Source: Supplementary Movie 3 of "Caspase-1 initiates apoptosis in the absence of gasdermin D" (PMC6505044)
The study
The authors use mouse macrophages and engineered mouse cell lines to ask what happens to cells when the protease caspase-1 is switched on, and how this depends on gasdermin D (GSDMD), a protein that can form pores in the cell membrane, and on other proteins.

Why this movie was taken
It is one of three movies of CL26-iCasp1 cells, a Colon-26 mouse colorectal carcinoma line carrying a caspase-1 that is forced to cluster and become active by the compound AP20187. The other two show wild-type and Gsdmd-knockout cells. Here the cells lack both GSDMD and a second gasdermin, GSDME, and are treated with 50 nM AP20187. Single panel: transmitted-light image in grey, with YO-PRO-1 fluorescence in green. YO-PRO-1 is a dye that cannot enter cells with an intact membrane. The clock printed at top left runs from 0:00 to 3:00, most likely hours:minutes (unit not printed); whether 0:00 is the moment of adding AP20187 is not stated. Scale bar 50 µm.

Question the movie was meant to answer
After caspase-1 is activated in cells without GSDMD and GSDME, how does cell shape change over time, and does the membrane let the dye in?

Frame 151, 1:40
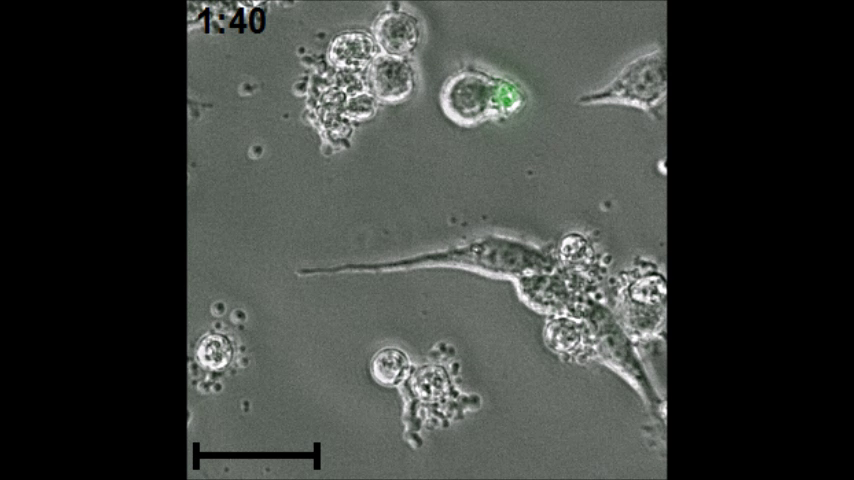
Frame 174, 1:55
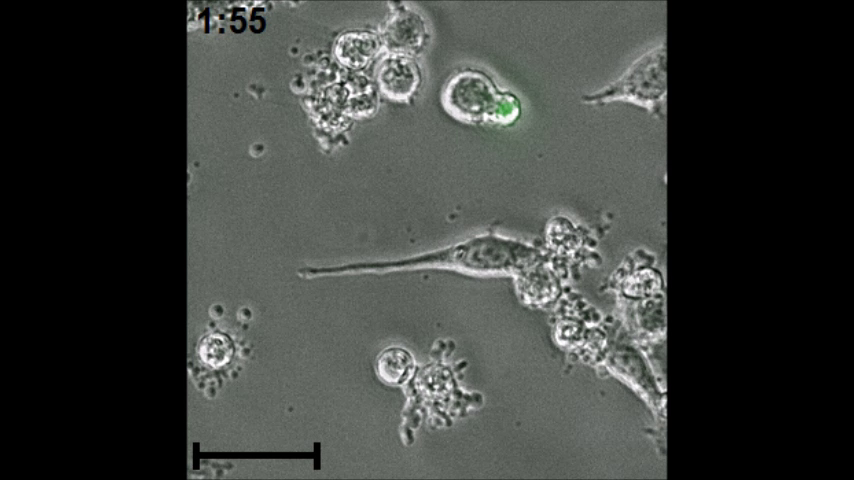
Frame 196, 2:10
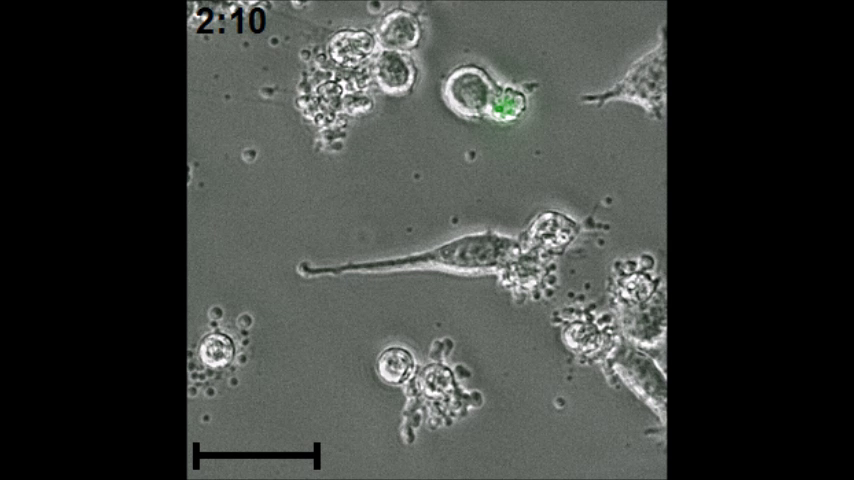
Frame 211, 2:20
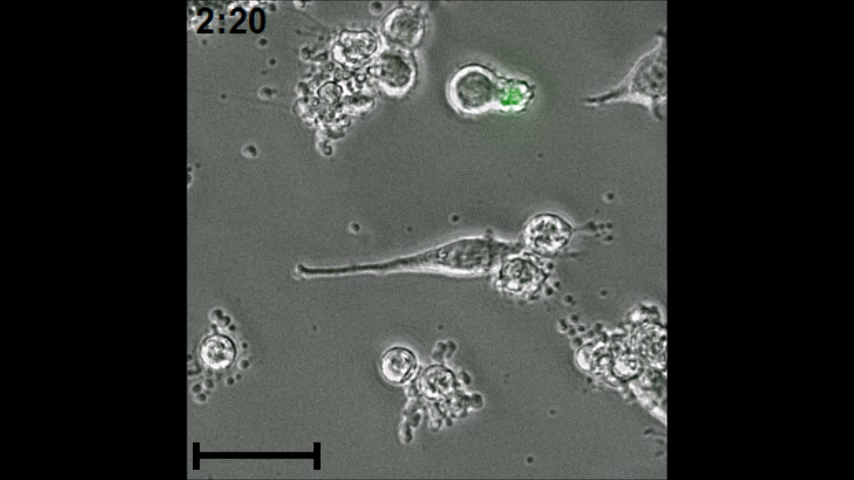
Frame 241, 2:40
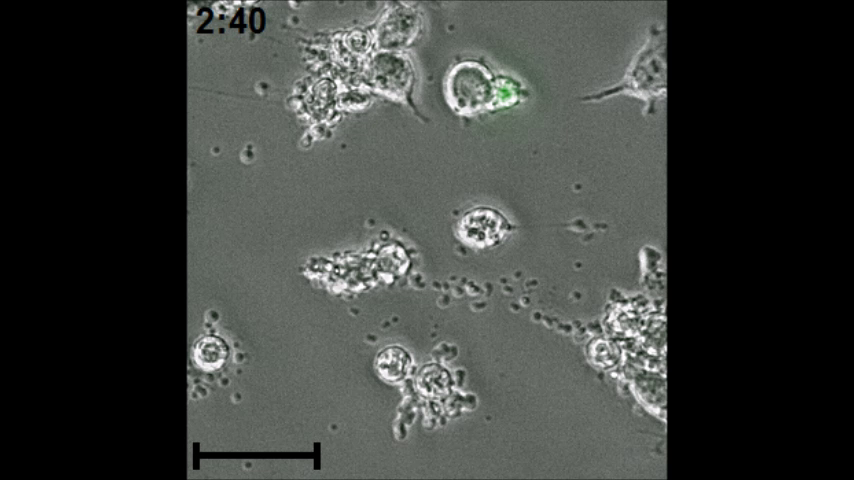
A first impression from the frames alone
A fragmented, blebbing cell regathers into one larger, granular sphere without taking up dye. Seen: at 1:40 this cell is a small smooth sphere with many beads around it. From 1:55 to 2:30 it becomes one broad granular sphere with few beads, and it stays so to 3:00. By eye against the scale bar, its diameter goes from about 12 µm to about 18-19 µm. Its companion also becomes rounder and less beaded by 2:55. Established: apoptotic bodies usually shrink or shed, while late swelling usually goes with lysis and dye entry. Inference: either blebs are reabsorbed in bulk, or a sealed cell is swelling osmotically and, without GSDME, does not rupture or leak. This would separate late swelling from dye permeability. The notes call it consolidation but do not consider a gain in volume.

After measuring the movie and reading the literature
A dying cell pulls its fragments back together
One dying cell that had broken into a small ball and a beaded lobe became a single sphere again, no wider than before it fell apart, and stayed sealed to the dye for the last hour of the movie.

What could not be tested comes first: the movie has no volume marker, no depth and no perturbation, so cause and true volume are inferred. The claim rests on one cell.

That Colon-26 cell, lacking GSDMD and GSDME and dying after caspase-1 activation, breaks into a smooth ball and a beaded lobe. Between about 1:50 and 2:10 it becomes one larger granular sphere. The outer diameter goes from 11.5 µm at 1:40 to about 17-19 µm at 2:00 and is about 18 µm at 3:00. Automatic rim fits show the same step, and two other apoptotic spheres do not enlarge. YO-PRO-1 signal stays at or near background, although a stained cell in the same frames is many times brighter. The movie has only 37 distinct images, 5 min apart.

A gain in volume is not established. The 1:40 value is a minimum. Just before blebbing the same cell measured about 18 x 21 µm, slightly more than its final size, though it was then attached and at the image edge. The lobe disappears as the main body grows, so the simplest account is that a lobe still joined to the cell is drawn back. Three measurements leave room for some swelling: the visible parts at 1:50 sum to less than the final body, inner-rim fits keep rising to 3:00, and a Gsdmd-knockout cell is 4-31% above its pre-bleb volume estimate before dye enters.

Regathering is uncommon here: 1 of 7 followed cells completes it, a companion rounds partly, a late spindle cell is undecided and four never do. In Movie 2 (Gsdmd knockout, GSDME present) about 4 of 6 followed cells regather before staining, and 2 of 6 stain while split. One was measured: about 22 µm before blebbing, one dye-free body from 2:05, dye from 2:30, then about 31 µm. So regathering is neither peculiar to the double knockout nor required for leak.

The paper reports that GSDME loss prevents early leak, with lysis by 24 h, and Supplementary Fig. 5g pictures round, bounded double-knockout cells at 4 h. The passages read do not describe reassembly. GSDME-null macrophages bleb without ballooning, and apoptotic fragments of cancer stem cells rebuild into 'blebbishields'. What remains new is one example of reassembly under a dye-excluding membrane without either gasdermin.

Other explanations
1. Osmotic swelling of a sealed body. For: the visible parts at 1:50 fall short of the final volume; inner-rim volume rises about 28% from 2:10 to 3:00; and the KO cell is already 4-31% above its pre-bleb volume estimate at 2:05-2:25, before clear dye entry, so swelling can precede dye. Against: the final outline does not exceed the pre-bleb outline, most of the change takes 5-10 min as the lobe vanishes, and outer ellipses do not rise after 2:20. As main cause 0.15; as a minor addition it cannot be excluded.

2. Rotation or lift-off showing a larger face of an unchanged body. For: the cell is dragged left and its earlier outline alternates. Against: the lobe stays gone for the next hour while the cell keeps moving. 0.13.

3. Fusion or overlap with a neighbour. Against: companion and spindle remain separate, and the sphere stands on clear background at 2:40. Capture of a neighbour's loose fragments cannot be excluded. 0.06.

4. Focus or scaling artefact. Against: two other spheres do not enlarge. About 0.01.

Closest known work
Nearest for the reassembly: PMC4876976 (opened, passages) and PMC4979437 (opened, passages), 'blebbishields', in which blebs or apoptotic bodies of cancer stem cells, tethered by filopodia, fuse to rebuild a cell that avoids secondary necrosis. Same: fragments regather into a sphere in a carcinoma line, with a tether visible here. Differs: no gasdermin knockouts in the passages read; no survival or resurrection is shown here, and in Movie 2 the event comes before lysis.

Nearest for the genotype: PMC5216131 (opened, passages), in which DFNA5/GSDME-null macrophages bleb and disassemble into small bodies without swelling or LDH release, while expressing cells bleb and then balloon. Same: GSDME loss blocks late swelling and leak. Differs: macrophages; no regathering in the passages read.

PMC8720079 (opened, passages): GSDME shortens the blebbing stage without dye; regathering not described there. PMC5713361 (opened, passages): round apoptotic cells resist secondary necrosis more than irregular ones, with genotoxic inducers.

Titles or abstract openings only: PMC4632591 and PMC6288192, PMC10657445 (NINJ1 activated by swelling), PMC7835517.

Left as new: one cell showing that such reassembly can occur under a dye-excluding membrane without GSDMD and GSDME.

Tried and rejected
A net volume gain was tested against the pre-bleb cell: the final sphere is not larger, with the limits stated on that baseline. Weak late dye entry was tested against a stained cell in the same frames: none seen. Focus or scaling was tested on two other spheres: neither enlarges. Fusion with a neighbour was checked by following the distinct images. The volume budget at 1:50 went against simple conservation (visible parts too small) but is a lower bound because of overlap. Inner-rim and outer-rim sizes disagree after 2:10. Fits at frames 166-189 and the frame 249 ellipse carry no weight. Not run: bead counts, z-stacks, osmotic or ROCK tests.

